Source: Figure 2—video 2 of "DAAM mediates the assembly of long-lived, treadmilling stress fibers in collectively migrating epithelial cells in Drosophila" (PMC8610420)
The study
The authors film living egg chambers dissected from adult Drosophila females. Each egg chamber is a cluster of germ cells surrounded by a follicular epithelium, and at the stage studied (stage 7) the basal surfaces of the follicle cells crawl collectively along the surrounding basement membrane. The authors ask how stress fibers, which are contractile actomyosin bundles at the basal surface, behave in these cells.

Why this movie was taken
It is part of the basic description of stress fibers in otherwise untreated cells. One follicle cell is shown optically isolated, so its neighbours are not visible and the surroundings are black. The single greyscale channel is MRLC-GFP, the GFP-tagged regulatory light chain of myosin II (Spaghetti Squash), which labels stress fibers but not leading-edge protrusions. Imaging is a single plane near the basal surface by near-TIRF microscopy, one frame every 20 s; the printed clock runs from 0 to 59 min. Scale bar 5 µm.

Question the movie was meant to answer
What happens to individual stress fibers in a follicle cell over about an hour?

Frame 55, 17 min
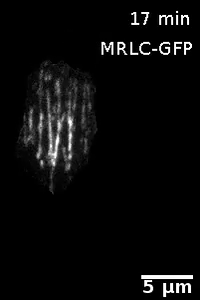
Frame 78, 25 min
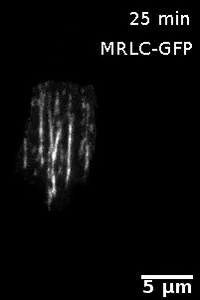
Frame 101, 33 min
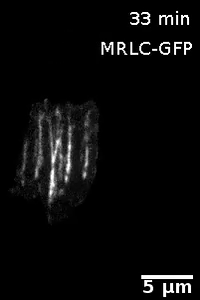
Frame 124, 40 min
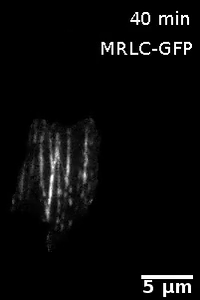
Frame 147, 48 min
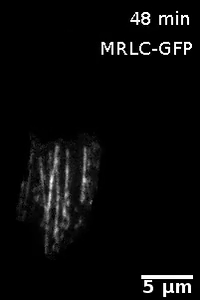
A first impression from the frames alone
Myosin converges from both ends of the array onto a nearly stationary mid-cell zone. Seen: MRLC features in the rear third move forward almost with the trailing edge. Mid-cell features such as the fork and the bright parallel fiber barely move. Puncta ahead of fibers move rearward before joining them, around 14-17, 19-25 and 48-55 min. Established: in simple treadmilling on fixed adhesions the rear would dissolve in place, and actin insertion at a front adhesion gives rearward flow. Inference: this array adds material in front and also contracts or slides up at the rear, so treadmilling and sliding act in different parts of the same fiber. Either contraction or insertion could drive the front flow.

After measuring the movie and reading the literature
Crawling cells' stress fibres shorten from both sides
In the crawling fly follicle cells measured, myosin on the stress fibres is carried forward at the rear and slows, stops or drifts slightly backward near the front, so the fibre material is squeezed together as the cell moves.

What cannot be tested here comes first. No movie blocks myosin, photomarks actin or carries a certain basement-membrane marker, so the cause of the flow is inferred. 

The cell crawls about one body length in this hour. The reader saw myosin converge from both ends of the fibre array. It does. Median velocity falls from 2.26 px/min at the rear, close to the edge's own speed, through zero about 70% of the way forward, to -0.48 px/min near the front. In single columns the fall was present in 109 of 109 time blocks. Frozen textures gave zero, even with the real moving outline. 

Two parts of the reader's picture need narrowing. There is no stationary mid-cell zone: the middle third was near rest in 17 of 106 blocks, and mid-cell myosin creeps forward. The rearward flow in front is slow and inconstant: 50 of 106 blocks here, and 4 of 9 neighbour columns beyond 0.2 px/min. 

The gradient repeats in 9 of 9 columns in about 6-7 neighbouring cells and in one two-colour cell (42 of 42 blocks). There Paxillin shows a shallower gradient, and myosin runs slightly faster than the adhesions toward the meeting point in 35 of 42 blocks behind it and 32 of 42 ahead of it. 

How is the shortening spread? I compared the data with simulated flows. Uniform shortening was recognised in 110 of 111 blocks and a single sliding boundary in all 111; the real cell fell between, 67 of 109 favouring a line. Several contracting segments would do this. A uniform contraction is not shown, and neither is one sliding rear segment on a fixed front. 

In one CK-666 cell, myosin moves inward from both ends in 16 of 16 blocks. It converges faster than in the main cell, and more than twice as fast as its own Paxillin. That undercuts any claim of one common rate and leaves insertion or slip at the end adhesions open. The array here also shortens over the hour, which explains roughly a fifth of the gradient. 

The source paper already reports the slight rearward pull on new adhesions, the sliding rear with shortening ahead of it, and two-ended shortening in arrested tissue, and Fig 4A shows the curved myosin traces. Inward flow of this kind is known in keratocytes. What is left is the measured profile, the forward motion of myosin well ahead of the rear, and the evidence against a single sliding segment, in about 8-9 migrating cells from about two egg chambers.

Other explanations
1. Single boundary between a sliding rear and a fixed front (the reader's separate parts; nearest to the paper's wording). For: 42 of 109 blocks fit one step better than a line, and the rearmost fifth moves as a block. Against: a simulated single step was preferred in 111 of 111 blocks, unlike the data. Not excluded for individual fibres. 0.15. 
2. Actin insertion at front adhesions drives the front flow. For: MRLC outruns Paxillin at the front (32 of 42 blocks); in the CK-666 cell MRLC converges more than twice as fast as Paxillin (-0.060 against -0.022 per min), which insertion or slip at end adhesions could give. Against: front adhesions themselves drift rearward in the two-colour cell (medians -0.19 to -0.35 px/min at 0.8 and beyond), though beyond 0.2 px/min in only 18 of 42 blocks. Not excluded; 0.25 as main driver of the front flow. It does not explain the rear. 
3. Myosin exchange moves the pattern, not the material. For: MRLC turns over. Against: features last about 10 min and Paxillin moves in the same sense. 0.15. 
4. Net shortening of the cell. It accounts for roughly a fifth of the gradient, not the rest. 
5. Drift, mask, moving-edge or window artefact: under 0.03. 
6. Bleed-through between colours could make Paxillin and MRLC agree too well; not measured. It would not create the MRLC gradient, seen with one label in the main movie.

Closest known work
PMC8610420 (source, opened): same cells and movies; reports front pull, stationary middle adhesions, sliding rear and two-ended shortening after arrest. Left as new: the numbers; that myosin behind the convergence point moves forward well ahead of the rear segment; and that a single sliding segment does not fit the single-column data. 
PMC3086868 (Barnhart 2011, keratocytes, passages opened): nearest outside paper opened. Actin network flows inward from the cell boundary relative to the substrate, fastest at the rear, from myosin against adhesion drag. Same kind of flow; differs in being a lamellipodial network in single cells, not stress fibres with internal adhesions in a tissue. 
PMC7877910 (Lehtimaki 2021, passages opened): photoactivated actin shows that cortical stress fibres do not elongate from adhesions and can flow slowly toward them; bears on rival 2. 
PMC4714978 and PMC11347286: abstracts only. Eight searches found no myosin velocity profile for these fibres, open-access titles and abstracts only.

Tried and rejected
Drift: rejected as cause of the gradient. Mask, edge and correlation bias: rejected by frozen and shifted controls in every measured movie, though CK-666 Paxillin had no such control. A mid-cell plateau: looked for and not found; middle third near zero in 17 of 106 blocks. 
Went against my reading: uniform shortening within a fibre not established (linear preferred in 67 of 109); front flow rearward in about half of blocks (50 of 106) and 4-6 of 9 neighbour columns; two lateral columns of the main cell have a positive front fifth (x 30 and 90); array length not constant; CK-666 rate higher than the main cell, and its Paxillin slope less than half of MRLC; individual features speed up as the rear approaches in only 56-84% of tracks. Forward values in the front fifth of three neighbour columns may come from the next cell's rear, which was not tested. 
Dropped: 'the same rate with and without migration'; 'most length is lost inside the fibre, not at its tip', because fibre tips were not tracked; nine columns as nine cells. A wide-field CK-666 estimate (-0.034 to -0.040) took in neighbouring cells. Fixed from the first report: the cell travels about one body length, not one and a half.

